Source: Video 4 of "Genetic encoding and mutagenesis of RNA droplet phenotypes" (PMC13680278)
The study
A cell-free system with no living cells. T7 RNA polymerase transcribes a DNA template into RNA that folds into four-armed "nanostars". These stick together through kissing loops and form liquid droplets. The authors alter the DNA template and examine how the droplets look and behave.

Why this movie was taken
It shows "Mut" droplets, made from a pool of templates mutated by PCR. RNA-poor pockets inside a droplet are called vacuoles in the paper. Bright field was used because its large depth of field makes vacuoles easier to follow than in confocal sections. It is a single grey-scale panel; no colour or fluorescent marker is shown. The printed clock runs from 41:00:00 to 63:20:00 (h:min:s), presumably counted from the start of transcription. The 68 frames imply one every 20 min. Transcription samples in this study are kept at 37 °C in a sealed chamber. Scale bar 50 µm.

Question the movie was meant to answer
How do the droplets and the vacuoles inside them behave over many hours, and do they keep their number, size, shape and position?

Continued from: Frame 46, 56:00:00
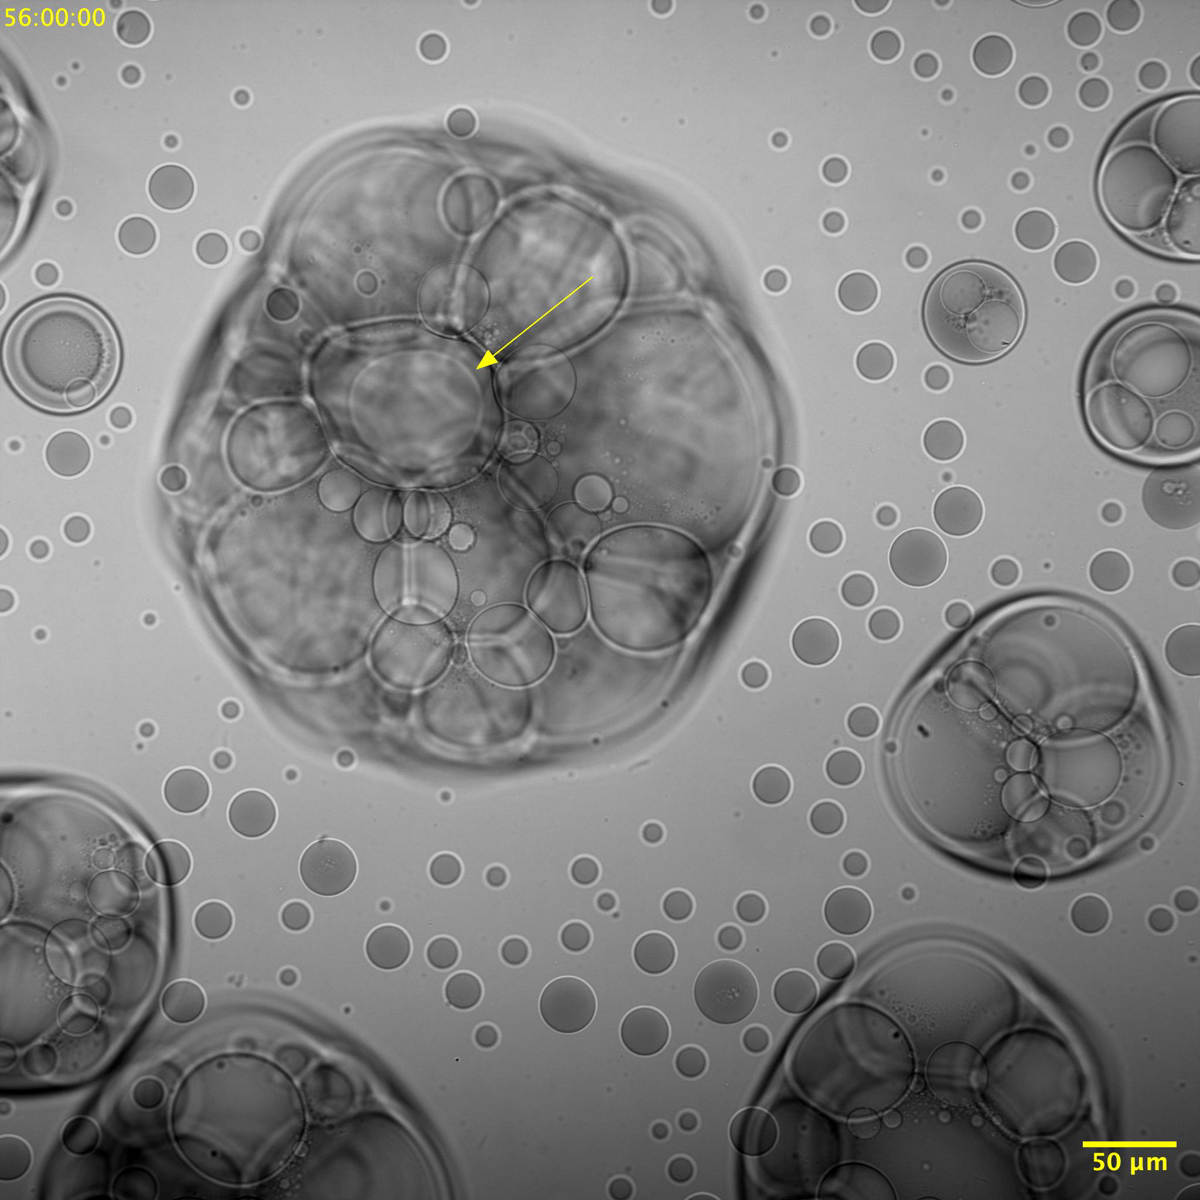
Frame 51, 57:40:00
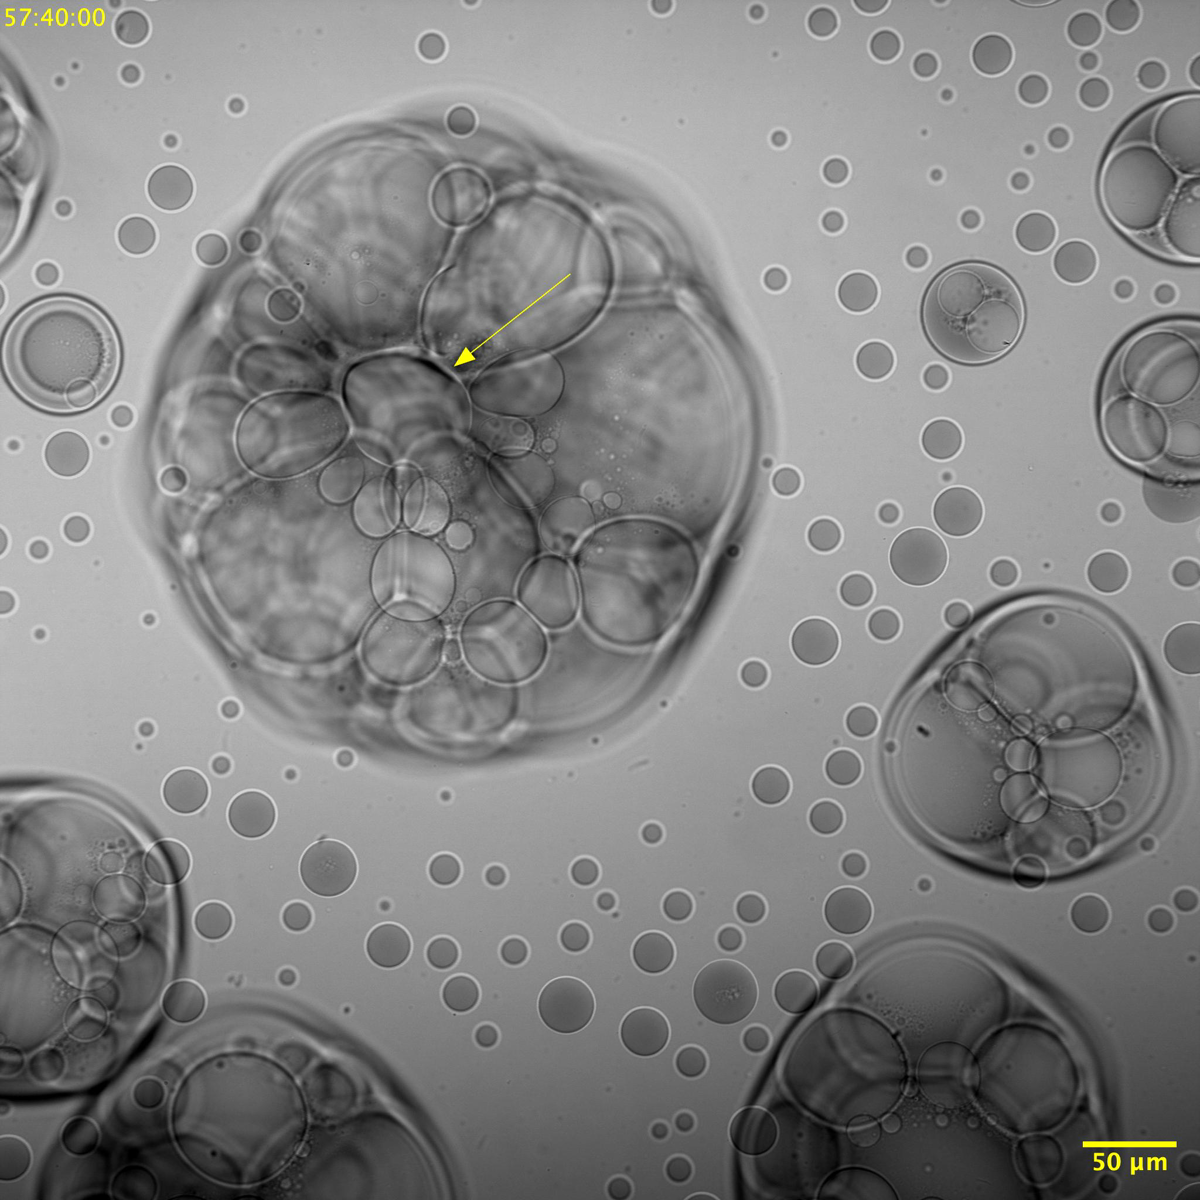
The burst central vacuole is probably now an open crater that the RNA liquid is closing. Its ring widens to meet the vacuole wall by about 56:40, leaving one contour, as expected if the cap's rim retracted fully, and weakening the idea of a nested vacuole. The cavity then shrinks from about 80 to under 70 µm across by 57:40, more slowly than at first: surface tension keeps pulling its wall inward, but crowded RNA walls and vacuoles must flow to fill the space. The droplet's projected area stays about 2% below its value before the rupture, as expected if fluid left it.

Neighbouring vacuoles stretch toward the cavity, as if drawn in by this flow. Between 57:20 and 57:40, a small vacuole just above it seems to join the large one beside it: the dividing wall disappears and a kinked common outline remains. Flow toward the crater may have thinned this wall, although small vacuoles merged here hours before the rupture too, and overlapping depths leave some doubt.

The whole droplet shifts roughly 10 µm with little change in overall width, so the loss of one vacuole seems to unbalance it. In the right-edge droplet, the recently merged vacuole rounds up as the droplet drifts over a speckled neighbour, which it overlaps without yet fusing.

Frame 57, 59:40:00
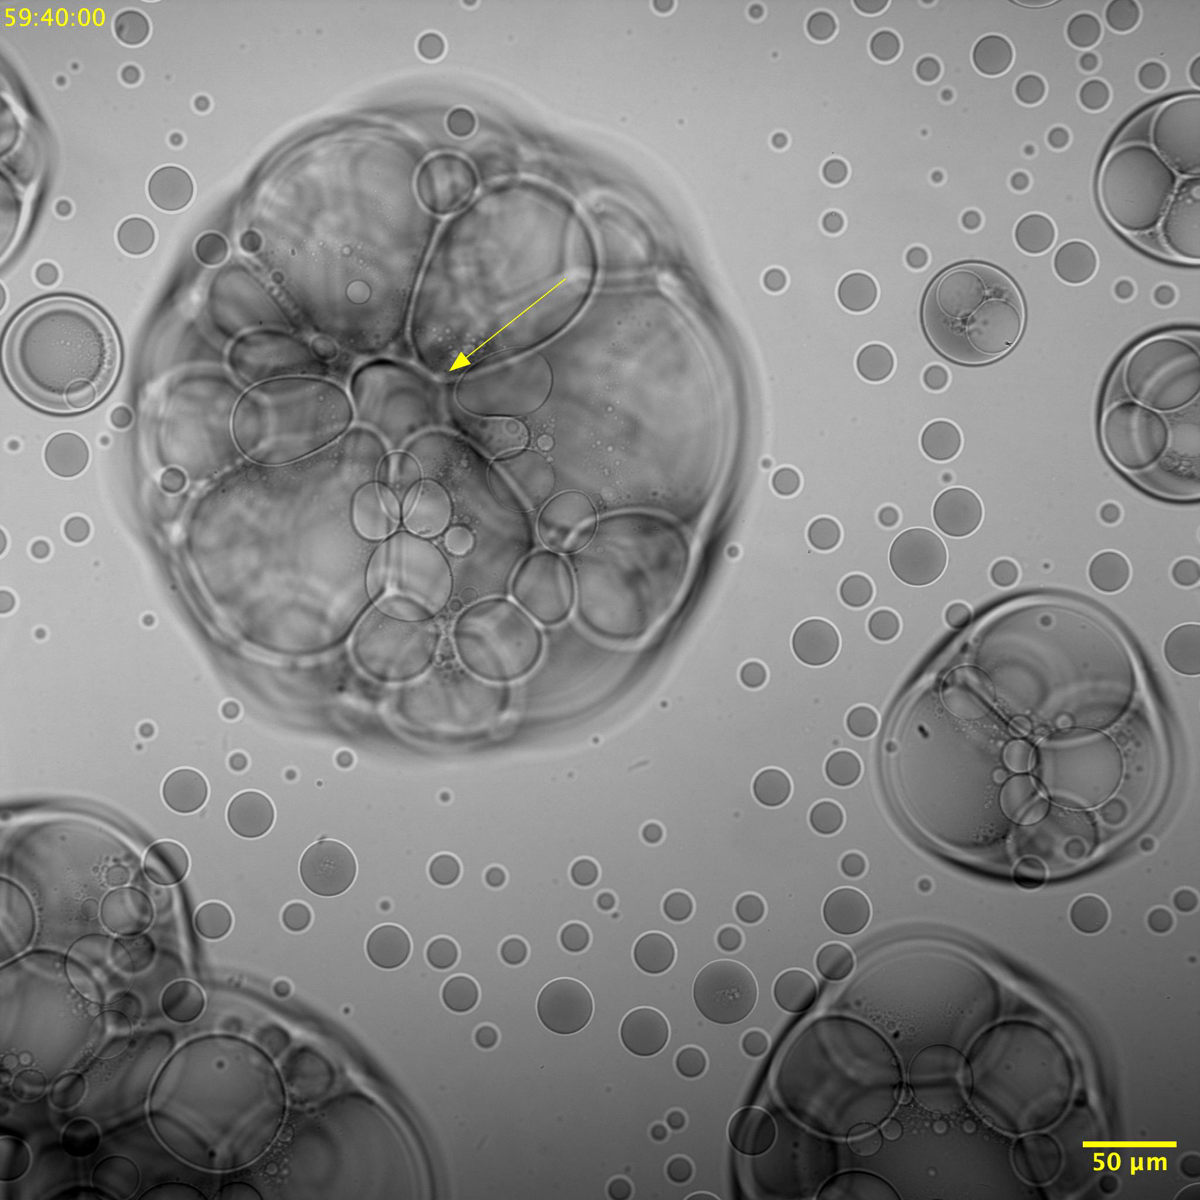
The RNA liquid keeps closing the crater while two other droplet pairs fuse. The cavity shrinks from about 65 to 45–50 µm across, slowly enough to suggest surface tension drives closure while crowded walls limit flow. Above it, the kinked vacuole outline straightens by about 58:20 and becomes smooth, strengthening the case for a vacuole merger. Between 59:00 and 59:40, a roughly 25 µm vacuole below the crater fades and is lost against the large vacuole it overlaps; this is probably another merger, although drainage or displacement in depth cannot be excluded.

At lower left, two foam-like droplets that had only touched or overlapped join between about 58:00 and 58:40. The dark boundary between them disappears, their notch begins to open out and their flanks draw together by about 10 µm, while their large vacuoles stay separate. At the right edge, the vacuolated droplet and its speckled neighbour, nearly 40 µm wide, share one outline by 58:20; the bump sinks to a smooth margin by 59:40, and the neighbour's cluster of small inclusions ends up intact inside the host. A small RNA droplet overlapping the largest one's upper left also vanishes by 58:40, probably absorbed. Isolated droplets barely change.

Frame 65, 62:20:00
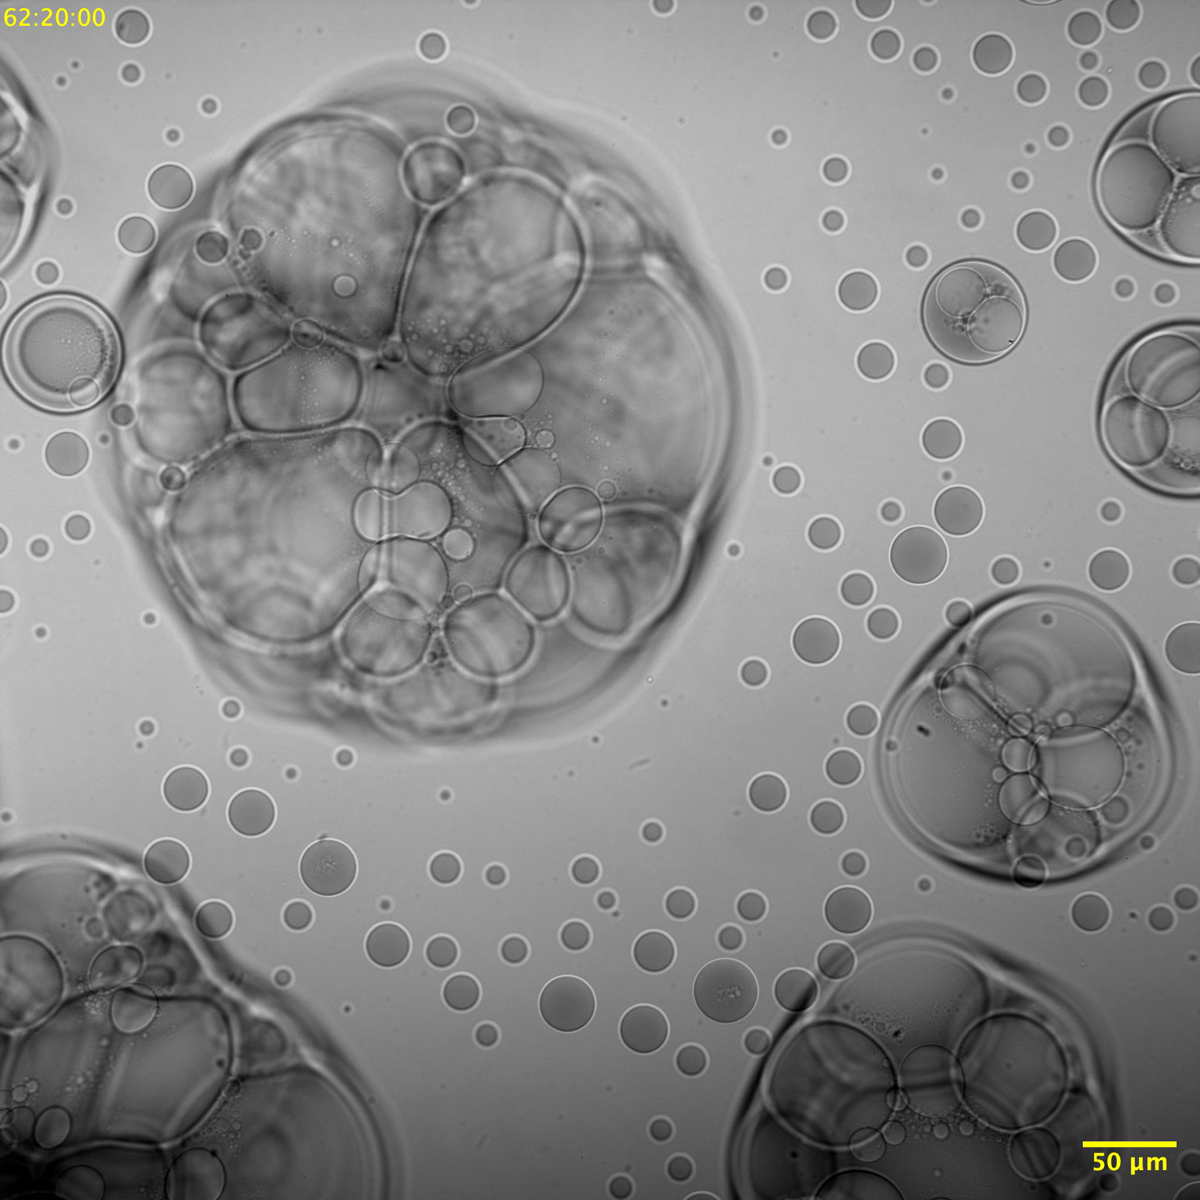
The RNA liquid is now nearly finished closing the crater, and its vacuoles are repacking into the space. The cavity narrows slowly until about 61:20, then loses its arched wall by 62:00, leaving a small angular gap. At the same time the oval vacuole beside it changes from overlapping its neighbour to sharing a thick wall with it, probably as it is drawn into the same layer. Between 62:00 and 62:20, two 25–30 µm vacuoles below the crater become one dumbbell with a wide waist, a clear vacuole merger: the RNA film probably ruptured and surface tension is widening the neck, with rounding still to come.

The fused droplet at lower left rounds up gradually: its saddle fills and its right-hand and upper margins retreat by about 20 µm in all, as surface tension shortens the joined outline. A small RNA droplet overlapping the saddle disappears by 61:00, probably absorbed. Between 61:00 and 61:20 the wall between its round 75 µm vacuole and the elongated one beside it vanishes, leaving one large vacuole with a kinked outline that smooths by about 62:00. This is a large vacuole merger, and fusion flow probably stretched and thinned that wall for nearly three hours before it broke. Elsewhere, isolated droplets and intact foams barely change.

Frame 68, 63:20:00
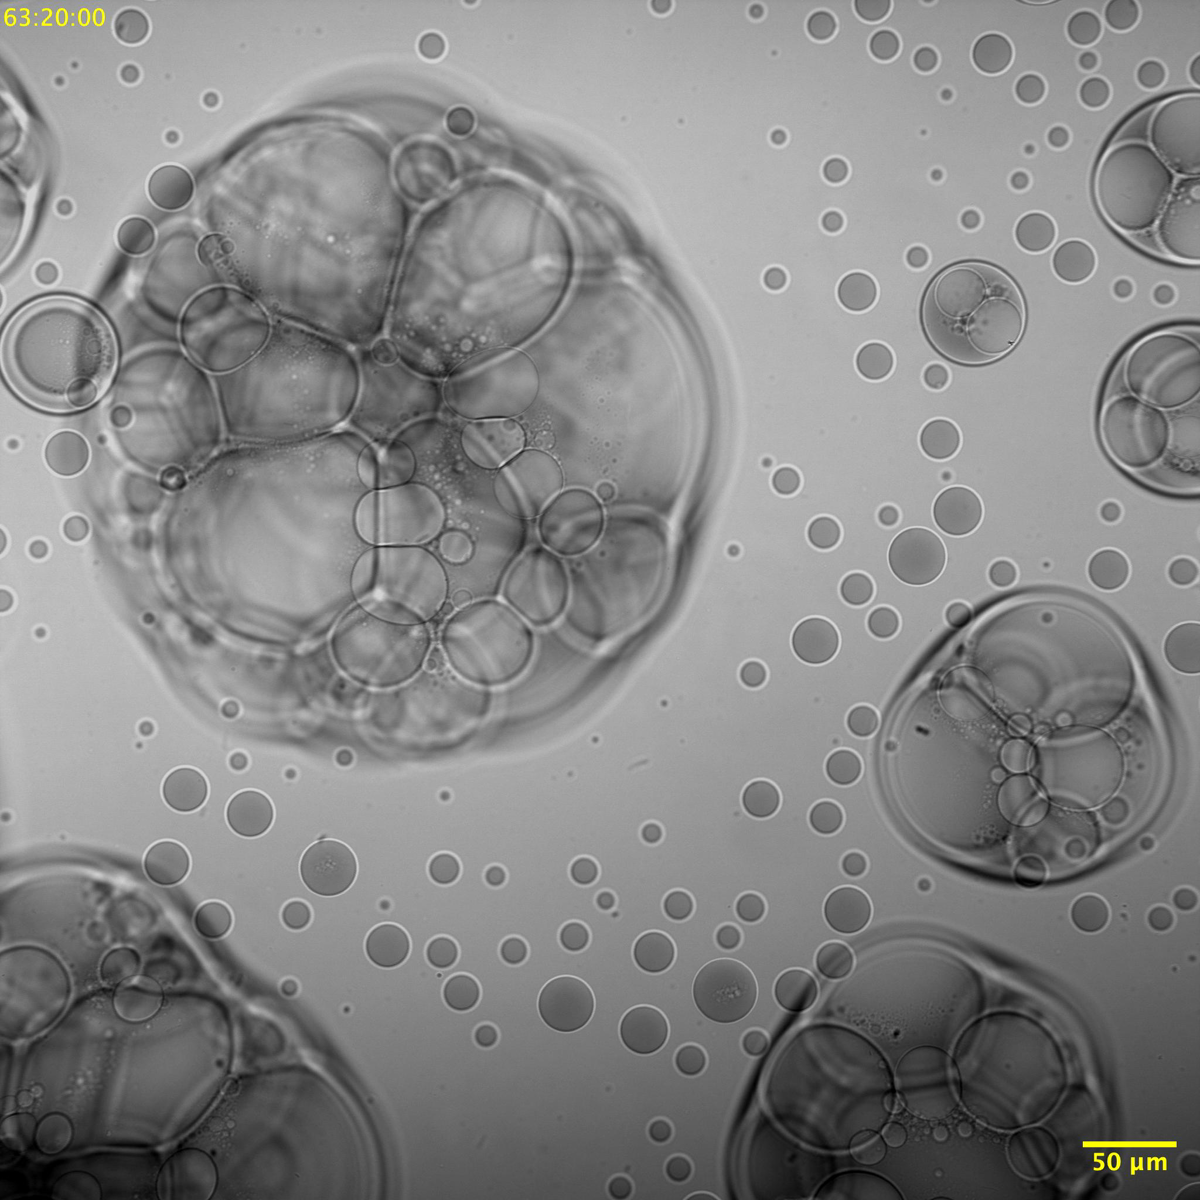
The merged vacuole below the crater is now completing its relaxation: its pinched waist has shallowed by 62:40 and it is a smooth oblong by 63:00, as expected when surface tension pulls out a neck against viscous RNA. This confirms the merger. The crater remains a small angular gap.

The largest droplet also slumps, mostly between 62:20 and 63:00: its left flank advances about 15 µm while its right edge retreats roughly 10 µm. As this begins, the diffuse pale patch inside the large lower-left vacuole becomes a round clearing with a definite edge at 62:40, then widens as overlying texture disappears. An RNA film above or below focus probably ruptured, joining stacked vacuoles and unbalancing the droplet; a film drawing back from the chamber surface could look similar. Neither the vacuole nor the droplet's projected area shrinks, arguing against drainage outside, in contrast to the earlier collapse. Nearby vacuoles shift, and a small circle in the upper-left vacuole vanishes.

Intact foams barely change between frames, but isolated vacuole-free droplets are by now about 5% narrower than at 41 h, so they slowly lose material. Over 22 h, then, vacuoles often persist, but number, shape and position are not preserved where films fail or droplets fuse.

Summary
In this cell-free system, RNA nanostars join through kissing loops into a viscous liquid that encloses RNA-poor vacuoles. At 41 h, small droplets mostly lack visible vacuoles while large ones resemble foams. Surface tension drives rounding and fusion; thin RNA walls keep vacuoles apart until a film fails. Foam-like droplets fuse at about 44:20–45:00 and 58:00–58:40, at first pooling their vacuoles without merging them. From 41:00 to 55:40 the largest droplet's projected area rises steadily by about 14%, and several vacuoles enlarge, suggesting slow swelling.

Small vacuoles merge in the largest droplet at 49:40–50:00 and 51:00–51:20, and two of about 30 µm merge in the right-edge droplet at 54:00–55:00. From 55:40 to 56:00, an RNA film probably opens the largest droplet's central vacuole to the outside. The vacuole shrinks abruptly and the droplet's area falls by 1.5%; the cavity then closes slowly to a small gap by 62:00 as neighbours are drawn in. Further mergers follow, clearest at 61:00–61:20 in the fused lower-left droplet and at 62:00–63:00 below the crater. The largest droplet slumps at 62:20–63:00. Isolated vacuole-free droplets keep their places but narrow by about 5%.

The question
The movie answers partly. Qualitatively it is clear: over 22 h, vacuoles are long-lived but not fixed. Until 55:20 the largest droplet's main vacuoles keep their neighbours, while their size, shape and position drift. Number changes too, first among small vacuoles (from 49:40) and later among large ones: one collapses (55:40–62:00), others merge (61:00–61:20, 62:00–63:00; probably 57:20–57:40 and 59:00–59:40). Droplet number falls through fusion. The study describes the video as a fusion involving a large vacuole; if it means the collapse, the loss of volume still points to drainage outside, which is inferred, not seen. Overlapping depths and cropped droplets prevent complete counts or volumes. This field has no unmutated droplets, but in the study's confocal movies unmutated droplets stay free of vacuoles while Mut droplets acquire them from about 4 h, so mutation appears necessary for vacuoles under these conditions.

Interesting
Vacuolated droplets swell while vacuole-free ones shrink slightly. An isolated droplet with one main vacuole, after absorbing a neighbour by 42:20, widens from about 64 µm at 43:00 to 67 µm at 60:00, and its vacuole had already grown from about 37 to 42 µm by 53:00. Trapped solutes may draw in water, as in DNA nanostar droplets [PMC10275875]; the vacuole-free droplets may lose RNA by dissolution or slow breakdown. Flattening could contribute to the widening; moderate confidence. Three-dimensional imaging and a change in outside osmolarity would test this.

The largest droplet starts to travel when its central vacuole collapses: its centre moves about 40 µm in under 8 h, against about 12 µm the other way during nearly 15 h of swelling. In DNA droplets, popping vacuoles drive fast motion by jetting [PMC10275875]; the slow drift here looks more like continued reshaping. The link is suggestive only. Because mergers began before the collapse, rupture is not needed for them, though flow toward the crater may thin nearby walls; low confidence. Puncturing one vacuole with a laser would test both ideas.

Tiny inclusions become more conspicuous beside vacuole walls, notably in the lower-right droplet from 41:00 to 56:00 and in the largest droplet's centre by 63:20. They could be new vacuoles, RNA microdroplets inside vacuoles, or film remnants. The increase is fairly clear, their identity unknown, and focus may contribute. Labelled RNA in confocal stacks would identify them; stopping transcription would test whether new RNA is needed.

